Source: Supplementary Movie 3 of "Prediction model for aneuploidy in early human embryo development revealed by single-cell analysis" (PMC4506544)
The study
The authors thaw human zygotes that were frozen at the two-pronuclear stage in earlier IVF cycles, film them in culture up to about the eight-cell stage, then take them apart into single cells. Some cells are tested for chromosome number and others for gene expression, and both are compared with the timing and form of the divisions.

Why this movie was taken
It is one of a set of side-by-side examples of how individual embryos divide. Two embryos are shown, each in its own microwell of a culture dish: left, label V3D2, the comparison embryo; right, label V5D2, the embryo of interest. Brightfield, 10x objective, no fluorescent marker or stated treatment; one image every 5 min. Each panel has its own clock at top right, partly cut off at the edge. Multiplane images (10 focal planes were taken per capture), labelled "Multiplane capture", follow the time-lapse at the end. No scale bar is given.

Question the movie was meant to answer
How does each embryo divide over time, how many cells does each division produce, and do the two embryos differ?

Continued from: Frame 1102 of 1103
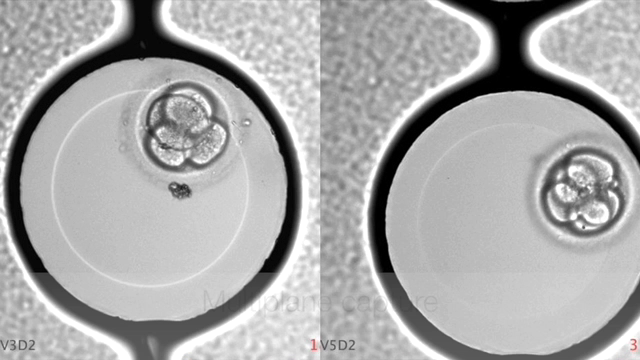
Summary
A human zygote cleaves without growing, using maternal supplies to partition its cytoplasm inside the zona. V3D2 briefly showed two touching pronuclei, lost its visible pronuclear border between 04:4x and about 05:0x, probably on entering mitosis, and split into two similar blastomeres by 07:5x. After about twelve hours, one blastomere divided at 19:5x-20:0x and its sister at 20:5x-21:0x, giving four cells that stayed stable to at least 24:3x.

V5D2's cortex flattened, notched and rounded repeatedly before division. A candidate pronucleus faded around 06:4x-06:5x, and opposing furrows gave two similar cells by 10:1x. The more granular daughter then held several ringed bodies, later a single larger ring that vanished within about five minutes at 21:1x. Its sister split in two at about 22:5x. The granular daughter split into three between 23:3x and 23:4x, in about ten minutes, giving five cells. Furrows normally follow the spindle, so a tripolar spindle is likely, but spindles and chromosomes are invisible in brightfield. The closing focal series shows stacked cells, not further development.

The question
The movie answers this well for cell number. V3D2 goes from one cell to two (frames 238-286), then through three (709-751) to four (751-829), by two-way splits. V5D2 goes from one to two (286-337), then through three to five (751-829), so the embryos differ at the second round. The outlines before and after the last split show that the granular blastomere made three cells while the other pair stayed unchanged, and the multiplane frames (1033, 1102) support five. Two furrows a few minutes apart cannot be told from one three-way cleavage, and whether every product has a nucleus is unknown. Timing was otherwise similar: about twelve hours from first to second cleavage in V3D2 and nearly thirteen in V5D2, near the eleven-hour median reported for euploid embryos (PMC11540439).

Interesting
The blastomere that split three ways had earlier held two or three small ringed bodies (from about 12:1x, frames 400-535), which gave way to one larger ring. If they were nuclei, the first mitosis may already have left chromosomes in separate groups, and extra spindle poles could follow. Their presence is clear; their identity and any causal link are guesses. Live DNA and lamin labels with centrosome labelling would test this. Tripolar second divisions in other human embryos gave sets of clones with missing chromosomes (PMC5575028), so here the three siblings might be abnormal and the other pair not, a mosaic that single-cell chromosome testing could reveal.

V5D2's flank was unusually mobile before first cleavage (frames 142-238) while small bodies, probably polar bodies, slid to its edge. Uneven actomyosin tension, thaw stress or the moving polar bodies could each contribute; any link to the later division is a guess. Imaging live actin and myosin reporters in fresh and thawed zygotes would test this.

Ruffling followed the first cleavage in both embryos: a folded patch and dented outline in V3D2 from 08:2x, smoothing by about 10:4x, and a thick, beaded contact in V5D2 by 11:0x. It did not prevent later two-way division in V3D2, so it may be ordinary membrane remodelling after cytokinesis. Scoring it across many embryos against each cell's chromosome number would test this.

